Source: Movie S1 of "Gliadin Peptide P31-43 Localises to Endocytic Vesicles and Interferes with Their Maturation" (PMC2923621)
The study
The authors give fluorescently labelled gliadin peptides, P31-43 or the control P57-68, to the human intestinal epithelial line CaCo-2 and study the trafficking of the vesicles that carry them. Gliadin is a wheat protein involved in celiac disease.

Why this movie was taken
It is one of two time-lapse movies used to measure vesicle movement. Live cells were kept under controlled temperature and CO2 and imaged by confocal microscopy after a 30-minute pulse with peptide, or after a further 3-hour chase. Red is the lissamine-labelled peptide. Green marks and lines are not fluorescence: they are tracks of vesicles picked by the observer, drawn over the images by software. Single panel. The methods state one frame every 30 s for 10 min; the file has 16 frames, with no printed clock or scale bar. The caption does not name the peptide; from the order in the text this is probably P31-43, but that is unsure, as is whether it shows pulse or chase.

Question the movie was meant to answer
How do individual peptide-carrying vesicles move during the observation period, in distance and direction?

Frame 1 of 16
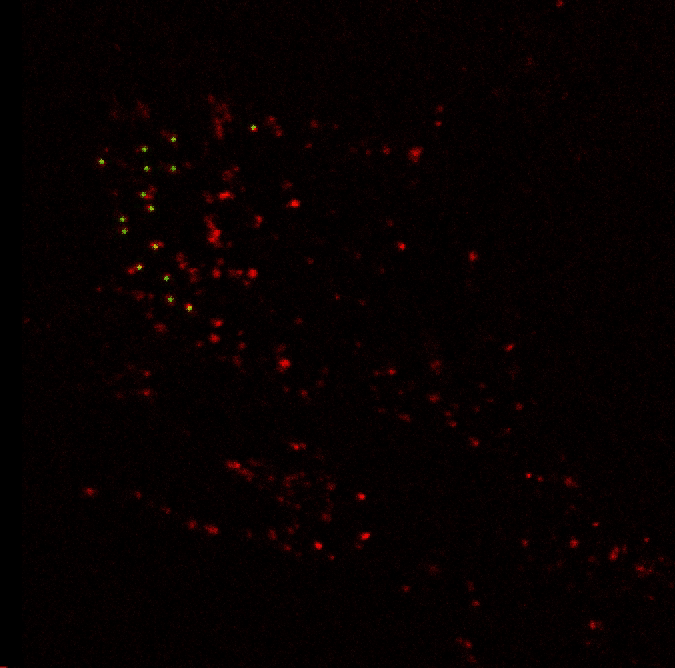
CaCo-2 cells, a human intestinal epithelial line, have taken up lissamine-labelled gliadin peptide and now hold it in membrane-bound vesicles, probably endosomes. In epithelial cells generally, such cargo enters by endocytosis and reaches early endosomes, which either recycle it or mature into late endosomes and lysosomes. Dynein and kinesin pull these vesicles along microtubules in runs, broken by pauses and by jiggling within the crowded cytoplasm. Motility can vary with maturation stage, so the distance and direction each vesicle travels may hint at how its cargo is being handled.

The peptide is already internalised: it sits in scores of discrete puncta, with little diffuse signal between them, as expected if it is enclosed rather than free in the cytosol. Brighter, larger spots probably hold more peptide, or are several vesicles too close to resolve; faint ones may lie partly out of the confocal plane. The puncta gather in several groups, probably different cells or cytoplasm around unlabelled nuclei, but no membrane or nuclear marker confirms this. The observer has picked about fifteen vesicles, nearly all along one side of the densest group, so the tracks will sample mainly that region. The marks are still points, and one frame cannot show movement or identify the compartment.

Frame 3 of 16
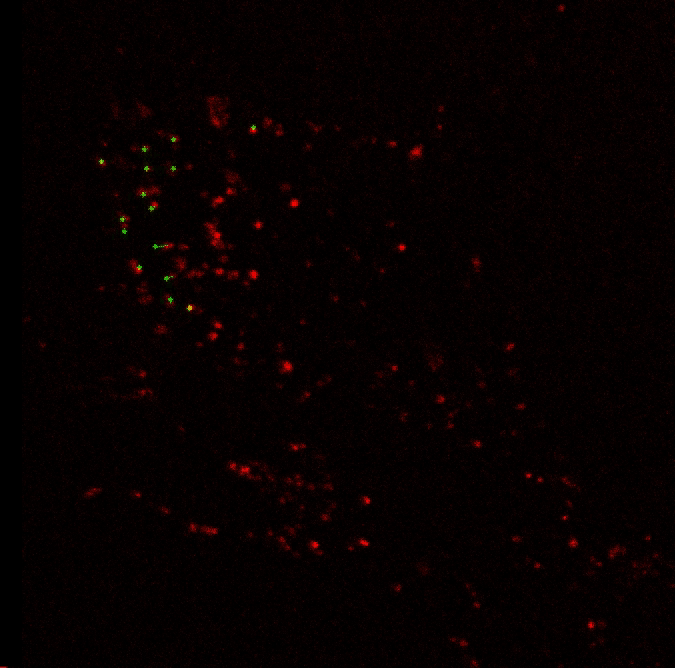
Most of the peptide-carrying vesicles are held in place while a few move directionally. The clearest is a tracked vesicle at the edge of the densest group: it shifts the same way in both intervals, toward the group's brighter middle, leaving a short, nearly straight track. A neighbour makes a smaller move in roughly the same direction. Persistent travel like this fits a motor-driven run along a microtubule, possibly by dynein if that direction leads to the cell centre, but neither microtubules nor nuclei are labelled.

Most other tracked vesicles stay within about their own width of the start, and one steps away and then returns to its mark, as expected for tethered or confined jiggling. Across the other groups, some bright vesicles hardly move while others make small shifts in differing directions, so whole-field drift cannot explain the runs. Clustered vesicles also rearrange, but fusion cannot be told from overlap or focus changes at this sampling.

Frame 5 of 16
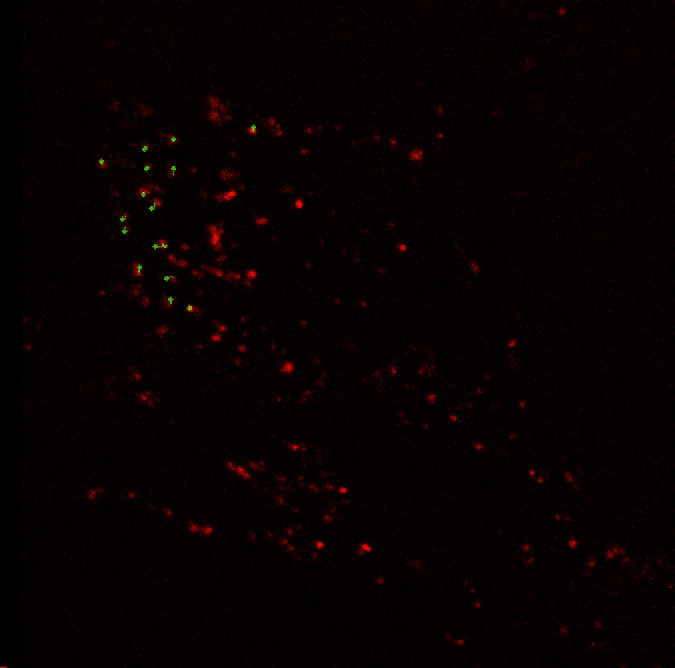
The vesicles alternate between runs and pauses, so an individual vesicle's motility is intermittent. The tracked vesicle that was heading for the interior of the densest group has stopped and backed up slightly along its own path, so its run was brief. Opposing dynein and kinesin on one vesicle could produce this, as could elastic recoil after a motor detaches. Other tracked vesicles make only short steps in differing directions, still consistent with confinement.

Longer moves occur among untracked vesicles. In the lower group, a bright vesicle sits almost still for one interval, then appears to jump about three vesicle widths toward its neighbours in the next; its old site is empty and an equally bright spot appears at the new one, but identity across the gap is inferred. At that group's edge another bright vesicle steps away by more than a width and is back near its start one frame later, a quick reversal. A dimmer, isolated vesicle moves the same way in both intervals, a steadier run. In the sparse far region a bright vesicle vanishes from its place; a fainter spot appears about three widths away and a dim one lies beside the old site, so either transport or leaving the focal plane could explain that. The tracked sample therefore probably misses some of the most mobile vesicles.

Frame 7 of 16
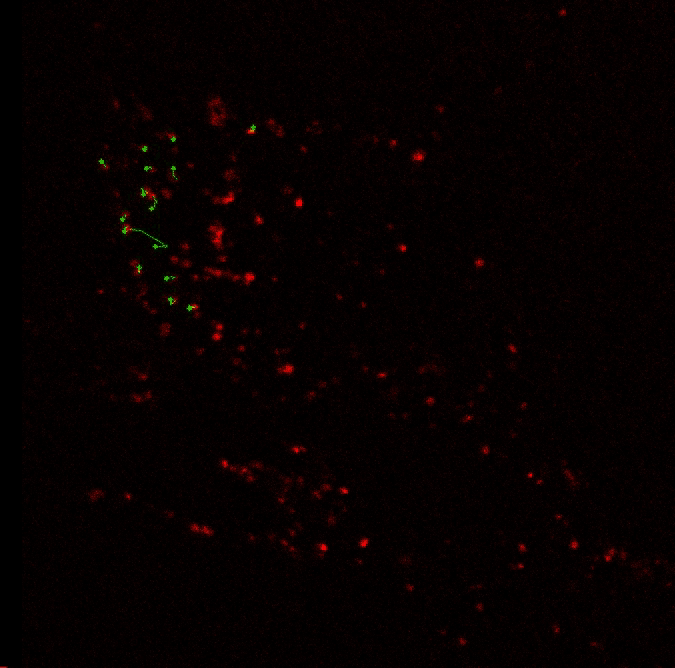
The vesicle that had travelled inward now reverses and makes the longest tracked run so far, so one peptide carrier can move both ways within a few frames. It leaves its pause site, crosses several vesicle widths toward the outer flank of the densest group in the first interval, then covers less distance in the second. A switch in dominance between opposing motors, or a transfer to another microtubule, would fit; if microtubule plus ends point outward here, kinesin probably drove the return. The small backstep seen earlier now looks more like the start of this reversal than elastic recoil.

The vesicle ends beside another tracked vesicle. They may have docked or begun to fuse, but overlap would look the same. Two neighbours extend short tracks in different directions, while most other tracked vesicles remain confined. Far from this group, a faint untracked vesicle appears to move the same way in both intervals, farther in the second, so long runs are not unique to the tracked region.

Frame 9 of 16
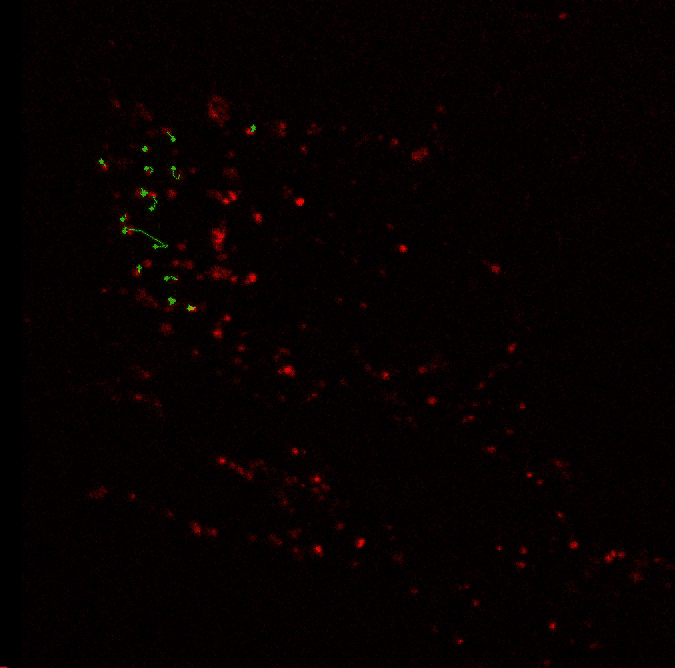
The vesicle that reversed has now parked: after its long outward run it stays beside its tracked neighbour through both intervals. Two spots still seem distinguishable there, so tethering or docking fits better than completed fusion, although chance proximity remains possible. At the upper edge of the same group, another tracked vesicle holds still and then makes a short, straight step away from its start, while most others remain confined.

Untracked vesicles again make the longer moves. In the lower group, a bright vesicle at the edge jumps about three widths toward its neighbours in one interval, then stops dead in the next. It is probably the vesicle that made the earlier jump: it starts from that landing site and keeps the same heading, so it advances in hops separated by a pause of about a minute, as if a motor re-engaged on the same or a parallel track. Its identity across each gap is inferred. An isolated vesicle, well away from the dense group, travels the same way in both intervals but slows in the second, as in a motor-driven run losing speed or pausing. Just below the dense group, two adjacent vesicles progressively separate. They were already distinct, so this shows independent transport, not fission.

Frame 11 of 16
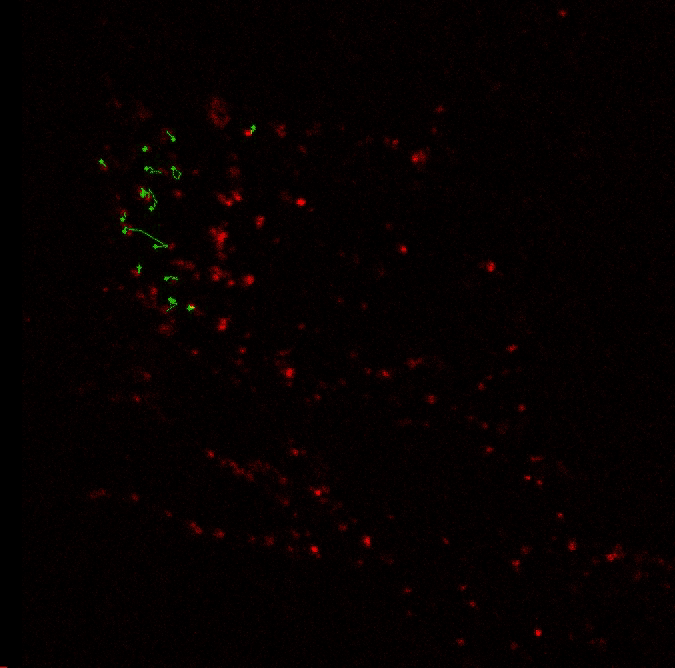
Long-range transport still falls to a minority of vesicles. The strongest candidate is a small untracked vesicle that appears to travel toward the lower group in both intervals, farther in the first, consistent with a motor-driven run losing speed; its identity is inferred across these gaps. A bright vesicle in the sparse far region does the opposite, barely shifting and then making a longer step. The outermost vesicle of a lined-up row in the lower group also advances outward, mostly in the second interval. The row may follow a microtubule, though none is labelled.

Just below the dense group, two neighbours stay apart for one interval, then become one elongated bright spot. They may have docked or begun to fuse, but close overlap would look the same.

Among tracked vesicles, two make short steps late in different directions, and another approaches its neighbour. The vesicle that reversed earlier remains parked, making its outward stop more than a brief pause at this sampling. In the first interval, a vesicle from deeper in the group moves about one width into the inner turn that the reversing vesicle had left. That site had stood empty, so the newcomer is a separate carrier and does not undercut the reversal.

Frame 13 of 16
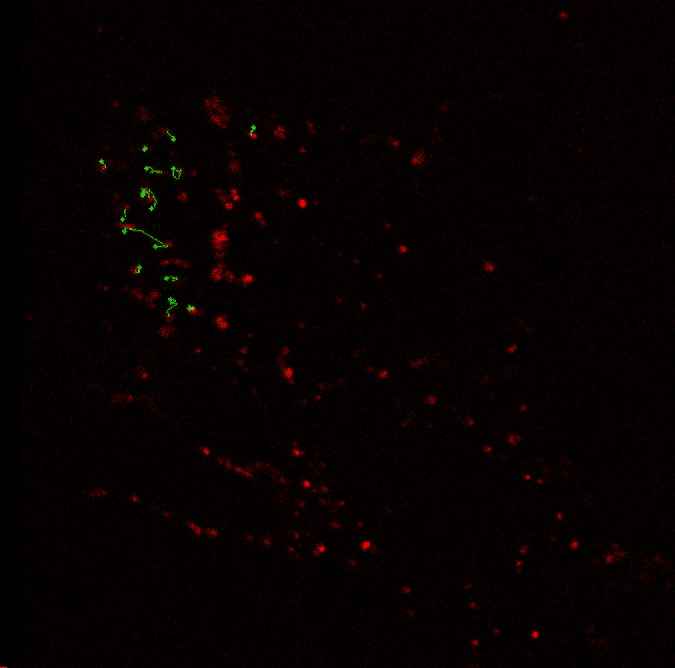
Peptide carriers in the same region are travelling in opposing directions, so the traffic is bidirectional. At the far end of the sparse region, two untracked vesicles appear to approach from opposite sides, each covering less distance in the second interval. In the lower group, a bright vesicle makes a steadier run toward the lined-up row, while another holds still and then steps the other way. The row's outermost vesicle keeps its outward heading but now only creeps, by less than half a width in each interval, and it stays in line with the row; that alignment fits a shared microtubule path or a cell edge without deciding between them. Dynein and kinesin on similarly oriented microtubules could produce the opposing traffic, as could one motor type on microtubules of mixed polarity.

Among tracked vesicles, two make short late extensions in different directions; most stay confined. The spot where the long outward run ended now looks stretched, from close overlap, docking or movement during the scan. The vesicle that had moved into that track's inner turn stays there.

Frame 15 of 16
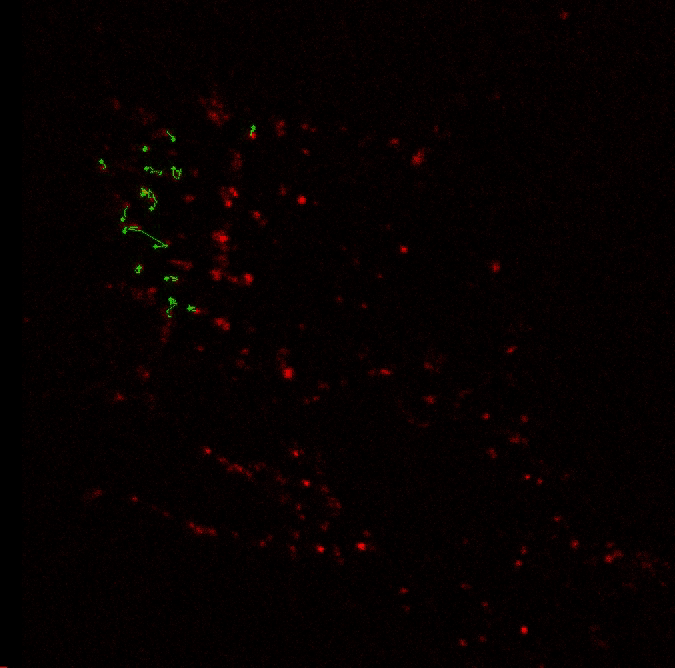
Peptide carriers keep switching between pauses and runs, so motility persists at this point. Only about one in twenty resolvable vesicles steps farther than its own width in an interval, against about one in ten at the start, but these are few vesicles and fewer are resolvable now, so a real slowing is not established. In the sparse far region, a bright untracked vesicle barely shifts and then makes a longer step. One neighbour steps the same way and then stops, while another appears to move the opposite way in both intervals. This supports independent, bidirectional motor transport over whole-field drift, although the dimmer identities are inferred. The bright vesicle at the edge of the lower group steps toward its neighbours and then holds. The lined-up row's outermost vesicle has stopped advancing, so its outward movement was also a limited run.

Most tracked vesicles remain confined. At the outer end of the longest track, a short inward extension appears, mainly in the second interval. The parked vesicle may be moving again, but its close neighbour could have made that step, so neither another reversal nor fusion is established.

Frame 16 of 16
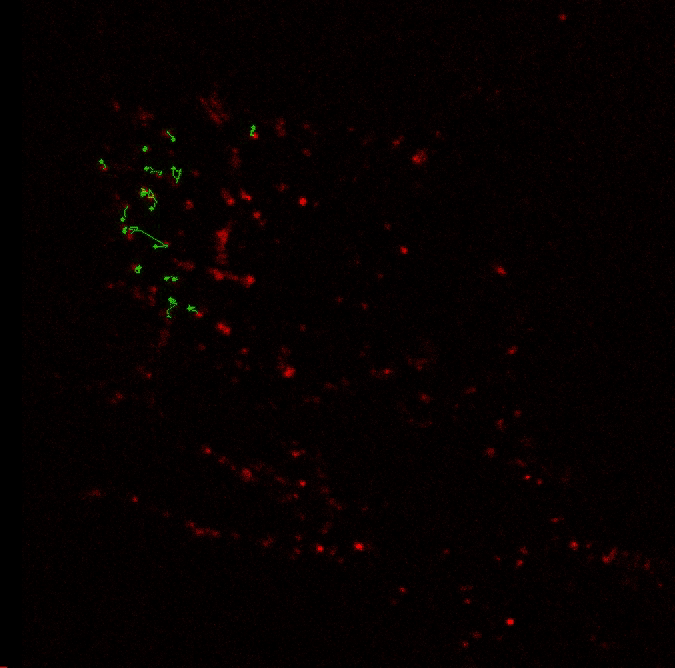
Peptide-carrying vesicles are still moving individually at the end of the movie, while most hold position. The clearest mover is a bright vesicle in the sparse far region, which steps about two of its own widths. Isolated bright vesicles elsewhere barely shift, as expected if motors move single vesicles rather than the whole field drifting. In the lined-up row, a stretched run of signal gives way to a compact bright spot slightly farther along, so vesicles may have bunched or docked, though overlap or focus could do the same. In the upper part of the dense group, two close neighbours now lie farther apart, again suggesting independent movement.

Tracked vesicles add only short extensions. The spot near the longest track's outer end steps about one width, back outward and to the side, so the inward move it had just made is not sustained. It now shows as a bright spot beside a fainter one, which argues against completed fusion, although which vesicle is which remains uncertain.

Overall, the tracks show mostly confined vesicles with brief, variably directed runs. They probably under-represent the mobile minority and cannot identify the compartment or explain its motility.

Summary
CaCo-2 cells hold the labelled gliadin peptide in discrete vesicles, probably endosomes, from the first frame to the last. In epithelial cells generally, dynein and kinesin carry such vesicles along microtubules in runs separated by pauses; vesicles carrying just these two motor types run, pause and reverse even outside cells (PMC10662051). The behaviour here fits that, although neither motors nor microtubules are labelled. Times assume 30 s per frame.

At 0–1 min most vesicles were confined, while one tracked vesicle made a short inward run. It paused by 2 min. By 3 min its track had run several vesicle widths outward, ending beside another vesicle, where it largely stayed until a brief inward step and return after 7 min. The reversal is inferred across one gap, but the old site emptied exactly as an equally bright spot appeared on the outward path. A bright untracked vesicle in the lower group made two jumps of about three widths the same way, at 1.5–2 and 3–3.5 min, pausing between them. From about 2 to 6 min the outermost vesicle of a lined-up row advanced outward by about three widths, mostly creeping, then stopped by 7 min. Untracked vesicles in several regions kept making runs in different directions, including at 7.5 min. Motility therefore persisted, but roughly 5–11% of resolvable vesicles stepped farther than their own width in any interval.

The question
The movie answers partly. Most tracked vesicles stay within about two of their own widths of the start, and their short steps share no direction (compare frames 1, 9 and 16). The longest track covers about five widths in all, inward and then outward, the outward part mainly between frames 5 and 7. Untracked vesicles travel up to about six widths, in differing directions (frames 4–16). Slow drift amounts to only about half a width over the whole movie, so it does not explain these runs. Motion is thus mostly confined, with brief, variably directed runs.

There is no scale bar, tracks come from one region, and fast movers can be lost between frames, so I cannot give absolute distances or a representative average. Nor can this movie alone show whether the peptide alters motility. In the companion movie more tracks are long and more vesicles step beyond their own width per interval (about 10–17%), but the captions do not say which peptide or time point each shows, and each movie is a single field. Other work reports that P31-43 enters early endocytic vesicles, reduces their motility and delays their maturation (PMC3045409); this movie would fit that if it shows P31-43, which is not confirmed.

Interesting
1. Vesicles in the lower group stay aligned in rows, and one advances outward from a row's end (frames 5–13, fastest between 10 and 11). They may share a microtubule or lie along a cell edge. The alignment is clear; its cause is a guess. Test with live tubulin and membrane labels, and nocodazole.

2. A bright vesicle in the sparse far region travels mostly one way, with pauses, while bright neighbours barely move (frames 5–16, about six widths; it brightens by frame 10, perhaps coming into focus). It may differ in maturation stage or motor recruitment. I am moderately sure of its identity, unsure of the cause. Test with faster imaging, Rab5 and Rab7 or LAMP1 labels, and dynein or kinesin inhibition.

3. A large patch at the top of the dense group has a dimmer centre, ring-like, in frames 7, 9 and 11, but is irregular or streaked in others. It could be an enlarged endosome with peptide near its membrane, or several clustered vesicles. My confidence is low. Test with z-stacks at higher resolution and an endosomal membrane marker.

